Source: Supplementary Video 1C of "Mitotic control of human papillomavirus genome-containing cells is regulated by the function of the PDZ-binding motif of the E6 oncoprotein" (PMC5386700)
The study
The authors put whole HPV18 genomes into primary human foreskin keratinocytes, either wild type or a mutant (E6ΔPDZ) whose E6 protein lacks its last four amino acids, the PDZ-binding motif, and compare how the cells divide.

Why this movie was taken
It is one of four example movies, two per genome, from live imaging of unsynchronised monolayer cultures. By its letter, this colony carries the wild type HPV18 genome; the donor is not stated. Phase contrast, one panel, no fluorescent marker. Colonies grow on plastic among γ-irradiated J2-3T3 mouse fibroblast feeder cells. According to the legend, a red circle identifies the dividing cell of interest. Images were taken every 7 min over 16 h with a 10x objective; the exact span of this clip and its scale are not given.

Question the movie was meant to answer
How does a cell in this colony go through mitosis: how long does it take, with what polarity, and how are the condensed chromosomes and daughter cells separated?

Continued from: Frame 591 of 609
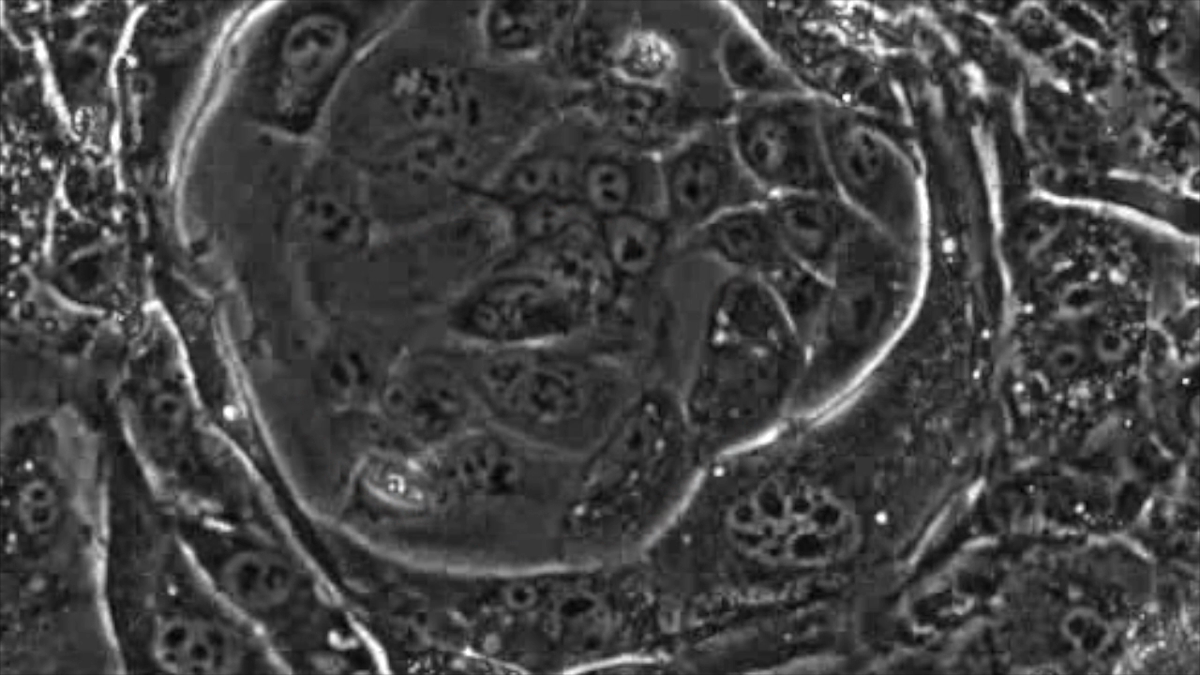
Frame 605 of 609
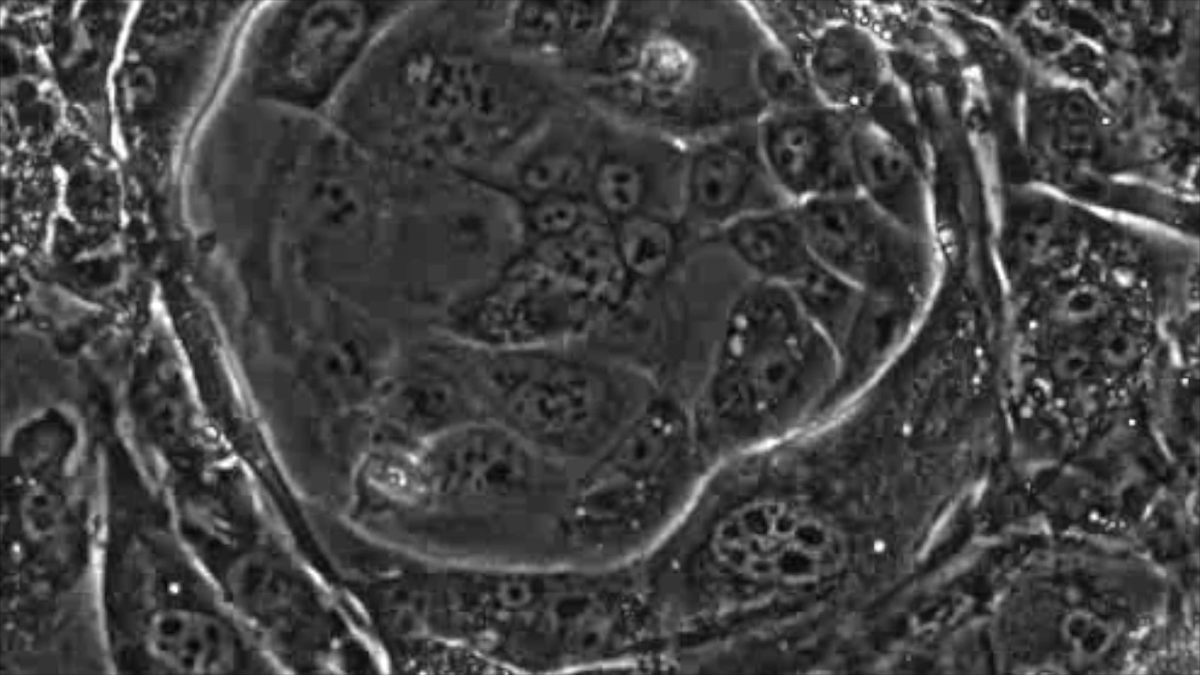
The giant keratinocyte's daughters end the sequence as two separate interphase cells. Both keep their nucleolus-like bodies, while the border between them brightens and cups the daughter toward the colony centre, probably as tension shifts across a new junction. Each nuclear area still holds a cluster of these bodies, so I cannot say whether each daughter has one nucleus or several. The visible outcome is a slow rounding, a fast furrow across the margin and two daughters kept in the monolayer, with chromosome segregation unresolved.

Behind the notch, the narrow keratinocyte flattens further and a nucleus with dark nucleolus-like bodies becomes distinct in its lower part. Nuclear re-formation after mitosis would fit, as would a nucleus coming into focus; without a second clear nucleus, division remains unproven.

The margin there advances again over about three picture steps, and the notch opens into a shallow curve, so the restraint has probably eased while protrusion continues.

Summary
Keratinocytes, by file letter carrying wild type HPV18, form a cohesive island among probable feeders. Junctions and actomyosin probably couple protrusion, crowding and mitotic rounding. Each picture is held for five frames; at 7 min per picture the clip spans about 14 h.

The sheet advances on one side until about frame 290 (near 7 h), then migrates the opposite way to the end, keeping an unbroken margin. It proliferates throughout: at least ten smaller cells divide (three by frame 101, two by 171, then one each by 245, 271, 291, 331 and 485), and three more probably do. All identified daughters stay in the monolayer. One daughter born at frame 331 rounds again at 411 and stays refractile to the end, probably dying.

The circled giant cell stays flat until about frame 465. It loses its nucleoli and contracts by frame 491 (11.4 h), rounds by 525, and furrows at 535 (12.5 h). Its daughters are flat again, with nucleolus-like bodies, by 565 and remain separate at 605.

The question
The movie answers this partly. The legend gives this clip as wild type "abnormal division". For the circled cell, nucleolar loss to separation takes roughly 90–100 min (frames 465–535), against about 20–45 min for smaller neighbours; rounding takes most of an hour, the furrow about one picture step. It divides into two touching daughters across the nearby margin, in the plane of the sheet. Unequal volume is unproven, and apicobasal polarity and Scribble or Dlg position cannot be seen. No plate or chromatid bands resolve in this cell, so faithful segregation is unknown. What looks unusual is the lobed or multiple nuclei before division, the slow mitosis, and clustered nuclear areas in both daughters. Smaller neighbours show paired bands (frames 155 and 261). One colony, without the E6ΔPDZ comparison, cannot show what the PDZ-binding motif does.

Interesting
1. The circled cell has a very broad, multi-lobed nuclear area (frames 381–461) and a mitosis two to four times longer than its neighbours', yet makes two daughters that each hold clustered nucleolus-like bodies. It may be polyploid or multinucleate, with its spindle poles clustered into two; in other cells, supernumerary centrosomes can cluster to allow a bipolar division [PMC6422193]. I am confident of the delay, moderately confident of the unusual nucleus, but not of the ploidy. H2B and centrosome reporters, followed by DNA content measurement, would test this.

2. A daughter at the lower margin rounds again less than two hours after its birth and never visibly respreads (frames 331–605). Death after a faulty division would fit, but arrest or extrusion is possible. Confidence is moderate for death, low for its cause. H2B with a caspase reporter would separate these.

3. Migration reverses, and a notch beside one margin repeatedly sharpens and relaxes (frames 251–605), suggesting tension shared through junctions and feeder resistance. The movement is clear; the cause is a guess. Traction-force imaging, laser cutting of junctions or removing feeders could test it.

